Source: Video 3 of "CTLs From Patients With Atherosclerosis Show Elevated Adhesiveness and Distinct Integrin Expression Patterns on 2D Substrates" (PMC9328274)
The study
The authors sort CD8+ cytotoxic T lymphocytes (CTLs) from the blood of patients with atherosclerosis and healthy donors, seed them on six kinds of coated or uncoated surface, and measure adhesion, movement, and integrin and chemokine receptor mRNAs.

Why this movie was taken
It is a representative recording from the random walk assay, with no imposed chemokine gradient. The cells are from patient 1, on plastic coated with fibronectin and then with medium conditioned by a cultured atherosclerotic plaque. Filming began after 24 h of incubation and a medium change. Single panel, phase contrast, x20 objective, 36.5-37°C, serum-free AIM-V medium; no fluorescent marker. Coloured lines are tracks of individual cells overlaid with the MTrackJ plugin in ImageJ; the colours distinguish tracks and report no molecule. Frames are 30 s apart; 300 frames, so about 2.5 h if none were dropped. No clock is printed. The white scale bar has no stated length.

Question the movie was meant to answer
How do these CTLs attach and move on this coating over time, and what paths do they take?

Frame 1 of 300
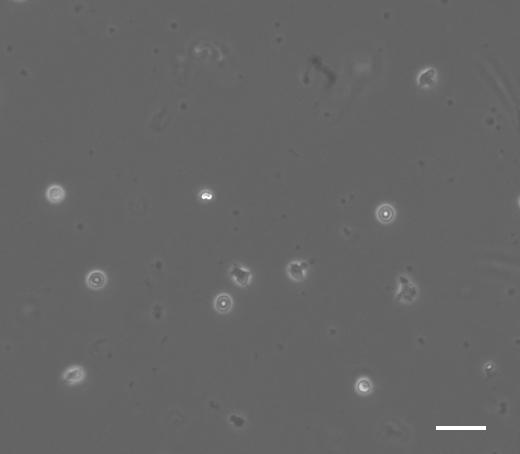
These are CD8+ cytotoxic T lymphocytes from a patient with atherosclerosis, cells that in the body must leave the blood and crawl through tissue to find targets. A T cell crawls by pushing out an actin-rich front, gripping with integrins and retracting its rear with myosin; in other work, α4β1 and α5β1 bind fibronectin, and chemokine signalling can activate α4β1 on T cells (PMC5076515). Here fibronectin offers the grip, and plaque-conditioned medium probably leaves chemokines and other secreted proteins adsorbed to it. With no gradient imposed, the assay asks whether this surface makes cells stick, and whether they then wander or stay put.

After 24 h on the coating, the population is mixed. Several cells remain spherical, refracting light into concentric rings, so they are unspread and probably held weakly, if at all. A few others are darker and angular with uneven edges. Some of these are probably spread and adherent, but a cell carried in the medium can also look irregular, so outline alone cannot count the attached cells. The cells are sparse and mostly separate, so neighbours should constrain them little. The small, very bright bodies may be dying cells or fragments. No tracks are drawn yet, and one frame cannot show which cells are motile: a spread cell may crawl or be anchored, and a round one may be resting, loosely attached or unhealthy.

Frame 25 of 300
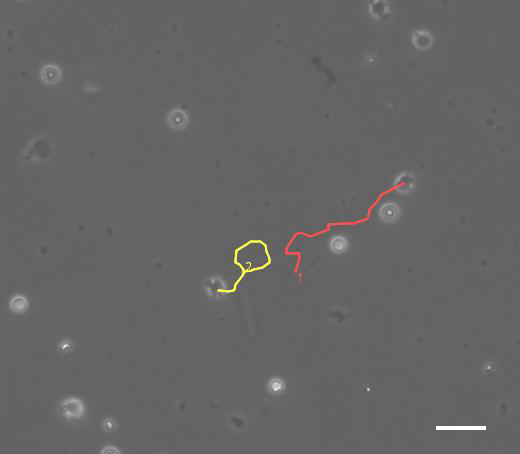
Two angular cells already spread at the start are now crawling in the amoeboid way, with different persistence. Cell 1 makes a brief hook, then holds one heading for most of these 12 min, ending about seven round-cell diameters away. It touches a round cell, skirts it and continues, probably by turning its front. Cell 2 covers nearly as long a path but steers through a closed loop before leaving the opposite way, so it gains little ground. Both keep changing outline, and the crawlers part with no shared heading, as expected without a gradient. The coating evidently grips without pinning them; their integrin bonds probably turn over quickly.

Several round cells instead drift the same way without changing shape, which fits passive carriage by fluid and little or no adhesion. Since cell 2's final run opposes that drift, flow cannot explain it. The round cell that cell 1 passes barely moves, so some round cells are held. Another angular cell, untracked, also changes course.

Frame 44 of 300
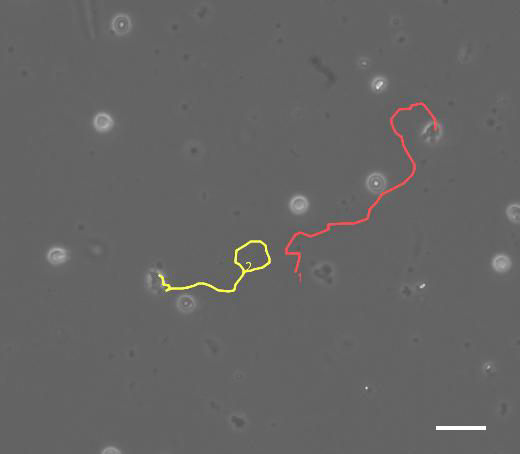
The two crawlers now swap behaviours, so persistence is a changing state in each cell rather than a fixed trait. Cell 1 travels about seven round-cell diameters in these 9.5 min but gains only about three, because it bends one way and then swings through a broad U-turn. It scarcely pauses, which suggests its existing front steers round rather than collapsing and re-forming at the rear. Cell 2 runs fairly straight for about 5 min, then nearly stalls and turns, still spread and changing outline. Its front has probably lost dominance, or its rear is releasing more slowly; phase contrast cannot separate these.

Round cells still stream past in a shared direction, and cell 1's last leg runs against it, so cell 1 propels itself. The round cell it skirted jiggles in place until about frame 40, then moves off with the drift at nearly half a diameter per 30 s, without spreading. Its hold of about 20 min was therefore weak and temporary, probably a few bonds giving way, and not firm adhesion. The untracked angular cell, still changing outline, leaves the field by about frame 30.

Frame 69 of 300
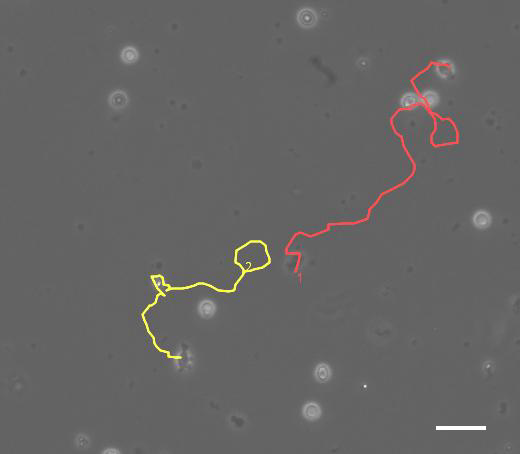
Both crawlers now keep moving while their fronts turn repeatedly, so path length buys little distance, the pattern of a local search. Over these 12.5 min, cell 1 travels about eight round-cell diameters but gains only about three. It closes a loop, crosses its own trail, runs fairly straight, then bends sharply again. Recrossing gives no sign that it avoids ground it has already covered. Cell 2's stall proves temporary: it makes a tight knot until about frame 52, then sweeps round in a wide arc. Its front probably lost dominance and then recovered, with the integrin grip retained throughout.

Unattached cells drift past in one direction over a wide range of speeds. The slowest ringed cells move at about the crawlers' own pace, while many other round cells and bright bodies go several times faster. Flow that quickens with height above the plastic would produce this spread, so the slow ringed cells probably lie near the surface, though weak bonds could also hold some back. Cell 1's straight run partly follows the drift, so it is weaker evidence for self-propulsion, but its looping and cell 2's arc against the flow are active. A ringed cell that lies against cell 2 for about 3 min moves on, so brief contact neither captures it nor stops the crawler.

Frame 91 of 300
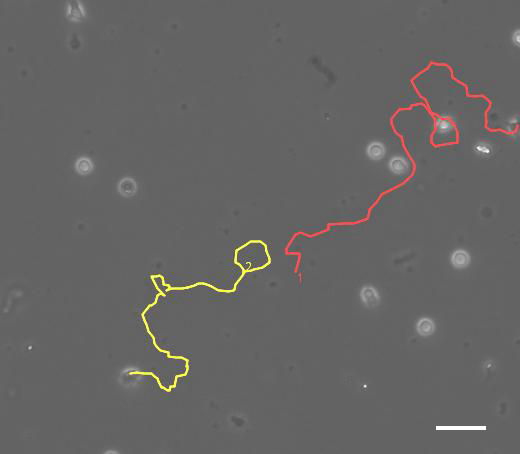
Cell 1 regains persistence while cell 2 reverses, so each cell again switches between ranging and local search without an imposed cue. Over these 11 min, cell 1 travels about six round-cell diameters and gains just over four. It zigzags at a fairly steady pace, as if its front keeps being re-aimed without collapsing. It is now at the edge of the field, so its track may soon end by exit, not detachment.

Cell 2 first works its way down against the drift, then slows around frames 80–84, turns back through a scalloped U-turn and accelerates into a straight leg. A weakened front probably regained dominance. That leg lies across the drift and partly with it, so the earlier descent is the better evidence of traction.

Most round cells are swept past at about one and a half diameters per 30 s, around six times the crawlers' pace, though a few ringed ones go much more slowly. A large mottled cell is carried some eighteen diameters across the field in 3.5 min, roughly ten times the crawlers' pace. An irregular outline alone therefore does not prove adhesion; continuous, self-steered tracks are better evidence.

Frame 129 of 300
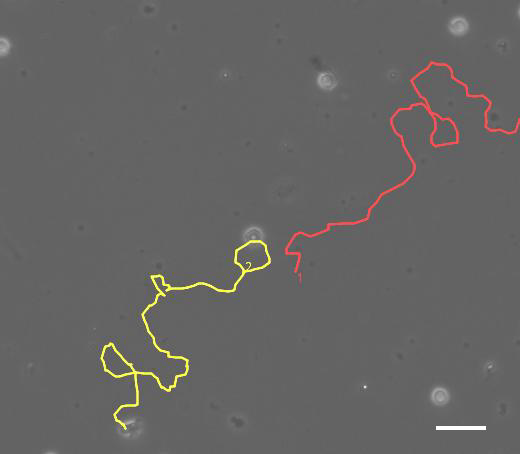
Cell 2 returns to local search: over these 19 min it crawls about nine round-cell diameters but gains only about three. It curls through a teardrop loop, crosses its own trail just after frame 110 and leaves nearly at right angles to its old path. Pace stays fairly even round the loop, so its front is probably being re-aimed while integrin bonds form and release. It slows in the last 3 min, while making a hairpin, much like its earlier slow turns. This second recrossing again gives no sign that the coating repels a cell from ground it has used.

Cell 1 crawls out of view by about frame 95, so its track ends by exit. From frame 98 to 108 an angular, spread cell shows at the same edge, close to where cell 1 left, and creeps against the drift before leaving again. It is probably cell 1 straying back untracked, still gripping, though a second crawler cannot be excluded.

Fixed specks on the plastic hold position while round cells are almost wholly replaced every few minutes, so these cells are moving rather than the stage. By frame 129, cell 2 is the only clearly spread crawler in view: sustained adhesion seems confined to a minority here, though one field cannot give the fraction.

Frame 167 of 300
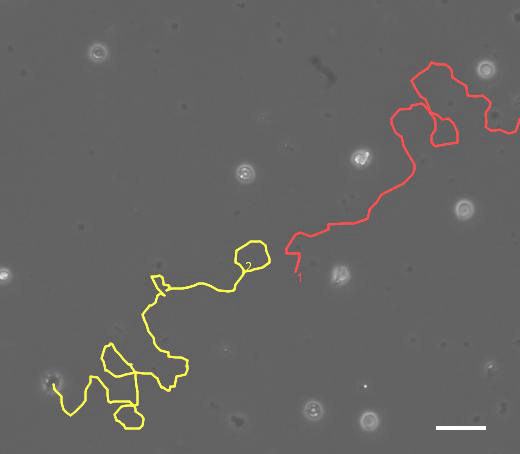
Cell 2 shifts from local search to a zigzag that takes it onto new ground: in these 19 min it crawls nearly ten round-cell diameters and gains just over four. It comes out of the hairpin into a small loop, which it closes by about frame 142, then runs off through broad bends. Its pace dips only around frames 142–148. The cell is tapered at 142, ragged at 148 and compact and angular at 154, so its front is probably re-aimed by competing protrusions while the integrin grip persists. A passing round cell lies beside it near the slowdown, but that may be coincidence.

What seems to be one joined pair of round cells drifts past from about frame 136 to 160 at about twice cell 2's pace, turning over as it goes. It stays paired, so the cells hold each other better than the coating holds them; phase contrast cannot tell adhesion from late division. Cell 2's descent after frame 154 opposes this drift, confirming traction. No other clear crawler appears.

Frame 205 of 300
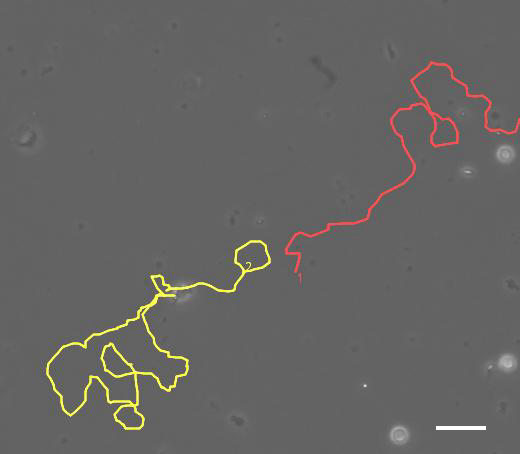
Cell 2 makes its most persistent run so far: in these 19 min it crawls about eight to nine round-cell diameters and gains just over seven. It sweeps round an arc, then holds one general heading, so a single front probably stays dominant and is only nudged. Its pace dips around frames 180–186 and 192–199, near small kinks, and recovers each time. The cell stays spread throughout and is elongated again by frame 199, which suggests its rear releases without loss of integrin grip.

This run brings it back toward ground it crossed earlier. It briefly runs along its old trail in reverse, then leaves it. One short overlap, after several crossings at steep angles, may be chance and does not show trail-following. After about 100 min it lies only some three diameters from its start, so persistent runs are being cancelled by later turns.

Far fewer round cells remain in view, yet no new crawler is clear; they have probably drifted away or out of focus rather than attached.

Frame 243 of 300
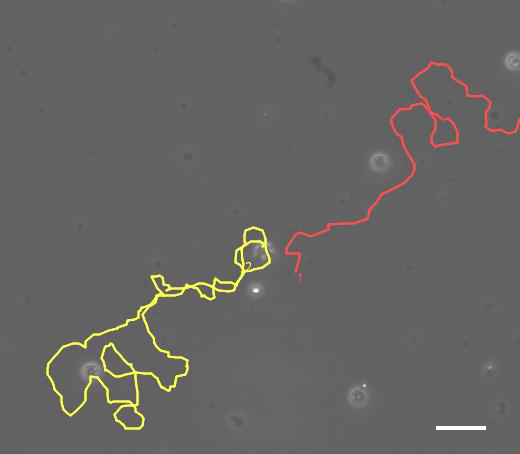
Cell 2 retraces old ground, crawling about eight to nine round-cell diameters in these 19 min and gaining about five, which brings it back close to its start after about 2 h. It weaves across its first outbound trail in reverse, nearly stalls around frames 218–224, then speeds up and loops over its opening loop. It stays irregular and spread throughout, so its front probably weakens and recovers without loss of grip.

The overlap is now longer, because the cell stays within about one cell width of the old trail for several diameters. It may favour a strip of better coating, or sense residue it left; in other work, neutrophils leave chemokine-bearing trails that T cells follow. A looping walk confined to a small area also meets its own trail often, so chance remains an adequate explanation for one cell with many departures.

Round cells return in numbers by frames 230–237, some with bright, compact centres (dying cells or a focus effect), then become sparse again. Their earlier scarcity was therefore a fluctuation in supply, and none visibly becomes a crawler.

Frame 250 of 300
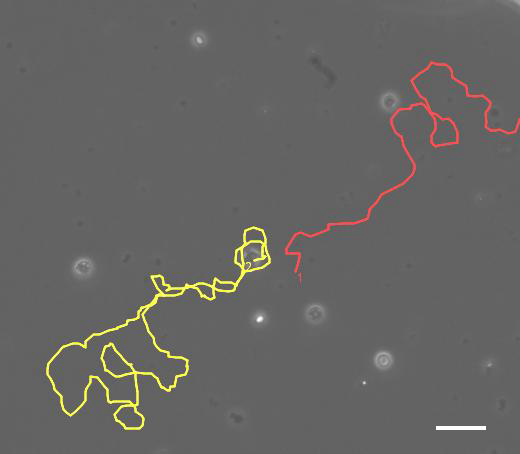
Cell 2 keeps its grip but nearly stalls, then turns back into its opening loop. In these 3.5 min it crawls only about one round-cell diameter. It barely advances until about frame 248, with ragged protrusions reaching outside the loop. By frame 249 these are no longer evident and the cell body lies inside. The outward front probably lost to one on the inner side as myosin drew in the rest. This turn leads off the old line, so it adds no support for trail-following.

Neighbouring round cells can be followed from frame to frame. Ringed ones drift at roughly two to three times cell 2's usual pace, and small bright bodies about three times faster still. The spread in speeds fits flow that quickens with height above the plastic. One bright body passes close beside cell 2 around frames 244–245 and appears to be carried on; cell 2 does not hold it. At frame 250 the hazy rim of something large enters a far corner of the field, well away from cell 2 and only after its turn has begun.

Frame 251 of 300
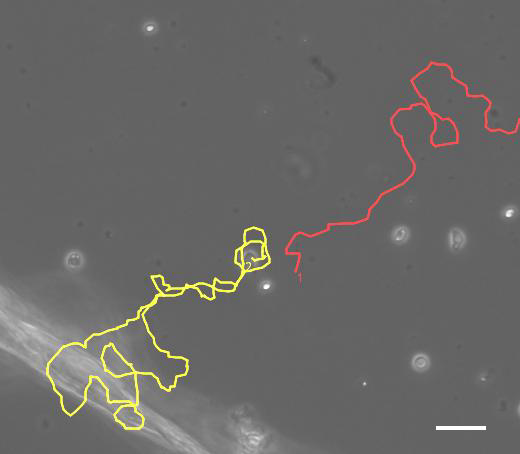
Cell 2 barely advances in these 30 s and stays gripped inside its opening loop, while a large fibrous strand appears across the area where it earlier looped and turned. The strand is at least a dozen round-cell diameters long and more than two wide, with lengthwise striations and hazy edges. No T cell could spread or assemble matrix on that scale in one frame, so it was almost certainly carried in. Fixed specks on the plastic hold position, which rules out a stage jump. One ringed cell can plausibly be matched to a short shift at the earlier drift pace, so a long gap in filming is unlikely. Other round bodies seem to jump about two diameters sideways, in opposite directions on the two sides of the field, so the flow is probably already disturbed.

The strand is probably floating above the plastic, partly out of focus. It could be a lint fibre or a shred of matrix or cell debris; phase contrast cannot say which. It lies well clear of cell 2, whose turn inward began before it was visible, so it did not cause that turn. Whether it sweeps cells along or offers them another surface needs later frames.

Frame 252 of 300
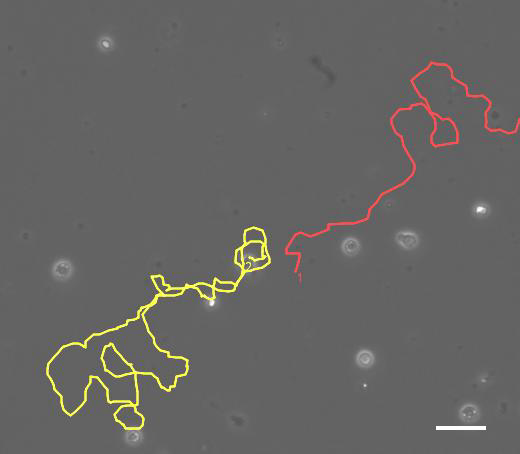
Cell 2 creeps only slightly inside its opening loop, while the unattached cells around it are swept along. Its integrin grip therefore seems to withstand a brief surge of the fluid, although its stall began before the strand came into view and cannot be blamed on it.

The strand is gone within 30 s, which supports a floating object over anything anchored to the coating. It was probably carried out of view, though it could have lifted out of focus. Several round cells can plausibly be matched to shifts of two to three diameters, roughly ten times cell 2's usual pace and well above the earlier ringed-cell drift. They move together sideways, nearly at right angles to the usual drift, so the flow has changed direction as well as speed. The strand may have moved with this surge, or dragged fluid along. A longer gap in filming is less likely, because one ringed cell near the strand's former path shifts by less than a diameter. It may be lower in the flow or weakly held.

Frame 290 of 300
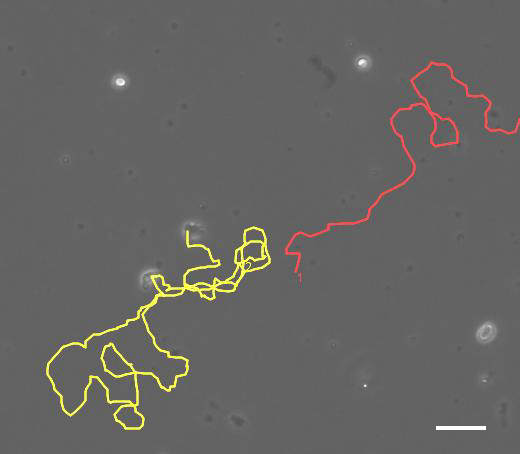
Cell 2 recovers from its stall and uses its old path only as far as a sharp turn: in these 19 min it crawls about nine round-cell diameters but gains only about three. By frame 258 it has left its opening loop, and it then follows the twice-crossed strip for roughly three diameters. Around frames 265–271 it slows and leaves almost at right angles, then zigzags onto new ground, still irregular and spread. A new front probably won there while integrin bonds kept turning over. This third pass follows directly from turning back along the same ground, so it adds little to the idea of a favoured strip, and the exit shows that the strip does not bind the cell to it.

A second irregular cell is caught beside cell 2's old trail. It seems to be carried in by the flow at one to three diameters per 30 s until frame 281, stops within one frame, and from frame 282 to 290 stays within about a diameter while its outline keeps changing. Bonds have probably formed fast enough to arrest it, and the changing edge suggests it is trying to spread. Another irregular cell passes it and drifts on, so arrest here is selective or a matter of chance contact.

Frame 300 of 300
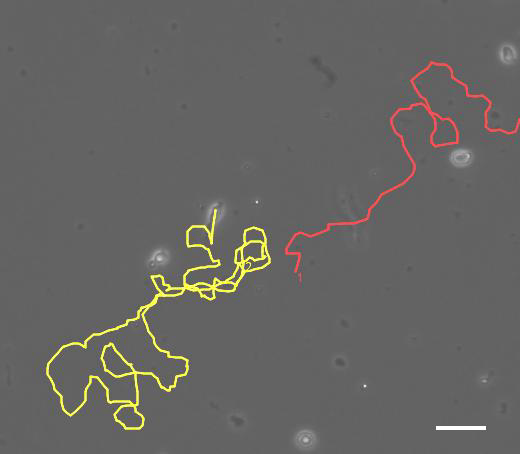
Cell 2 is still searching locally when filming ends. Over these 5 min it crawls about three and a half round-cell diameters but gains less than two. It hooks over, dips against the drift by frame 295, then reverses into a faster, straight run. By frame 300 it is elongated along that run, as a single dominant front would make it. The run follows the drift, so the dip is the better evidence of traction. After about 2.5 h it lies only some three diameters from its start: the coating supports sustained crawling, but repeated re-aiming cancels most of the travel.

Its irregular neighbour stays within little more than a diameter and is probably attached. It becomes compact and bright by frame 298, then uneven again, so its spreading is unstable, perhaps through myosin contraction or loosening bonds.

A ringed cell near the field edge barely moves from frame 295 while others stream past, so rings do not always mean floating; a few bonds may hold it unspread.

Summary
CD8+ T cells crawl by coupling an actin-driven front to short-lived integrin bonds and a myosin-retracted rear. Here fibronectin probably supplies the grip; adsorbed plaque proteins may tune it.

At 0 min, most cells were round. Of the few irregular ones, three behaved as attached crawlers, and at least one was simply carried away. The two tracked crawlers gave the record; the third, untracked, left the field by about 15 min. Cell 1 held one heading for most of the first 12 min, looped between about 12 and 34 min, then left the field by 47 min, about thirteen round-cell diameters from its start; a similar cell reappeared at that edge from about 48 to 54 min. Cell 2 crawled throughout, usually at about half a diameter per minute. It searched locally until about 75 min, ran persistently from 83 to 102 min, and returned near its start by 121 min. It nearly stalled around 121–125 min, kept its grip as nearby fluid surged sideways when a large strand passed, then resumed crawling. At 149.5 min it lay only about three and a half diameters from its start. Most round cells drifted past, although a few were held temporarily.

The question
The movie answers this partly. Paths are clear: both cells follow winding, looping tracks, alternating persistent runs with sharp turns (frames 25–91 for cell 1; 1–300 for cell 2). They share no sustained heading, and legs against the drift show traction. Attachment is less clear. Cell 2 stays attached yet mobile for 2.5 h, while most round cells are carried past; one irregular cell seems to be caught from the flow late (frames 282–300). Filming began after 24 h, so initial attachment is mostly missed. Two tracked cells in one field cannot give an adherent fraction or prove a random walk. Companion recordings from the same patient also show a few winding crawlers among many drifting round cells on fibronectin alone and on uncoated plastic, so crawling itself cannot be credited to plaque medium or even to fibronectin.

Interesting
1. Cell 2 reused one strip on three passes (frames 1–69, 205–243, 258–271). It may favour patchy coating or residue it deposited. Confidence is low: it left the strip readily, and walks rebuilt from its own steps and turns overlap themselves as much about one time in five. Label the fibronectin, track many cells, and compare overlap with simulated persistent walks and freshly coated controls.

2. Persistence switched within each cell. Some turns came with slowing (frames 36–52, 217–250), but over cell 2's whole track pace and turning were barely related. In zebrafish, faster T cells are the more persistent ones (PMC7237209); one cell here cannot test that. Competing fronts may be re-aiming a cell that keeps its grip. I am confident of the switching, but not of the mechanism. Image F-actin and myosin, and inhibit Arp2/3 or ROCK.

3. Unattached cells differed in hold: most drifted, some paused, one beside cell 1 was released around frame 40, and one irregular cell was arrested at about frame 282. Integrin activation may differ between cells, or some may be dying. Confidence is moderate for differing hold and low for cause. Apply controlled flow with a viability dye and activation-specific β1 antibody, and repeat with α4 or α5 blocked.

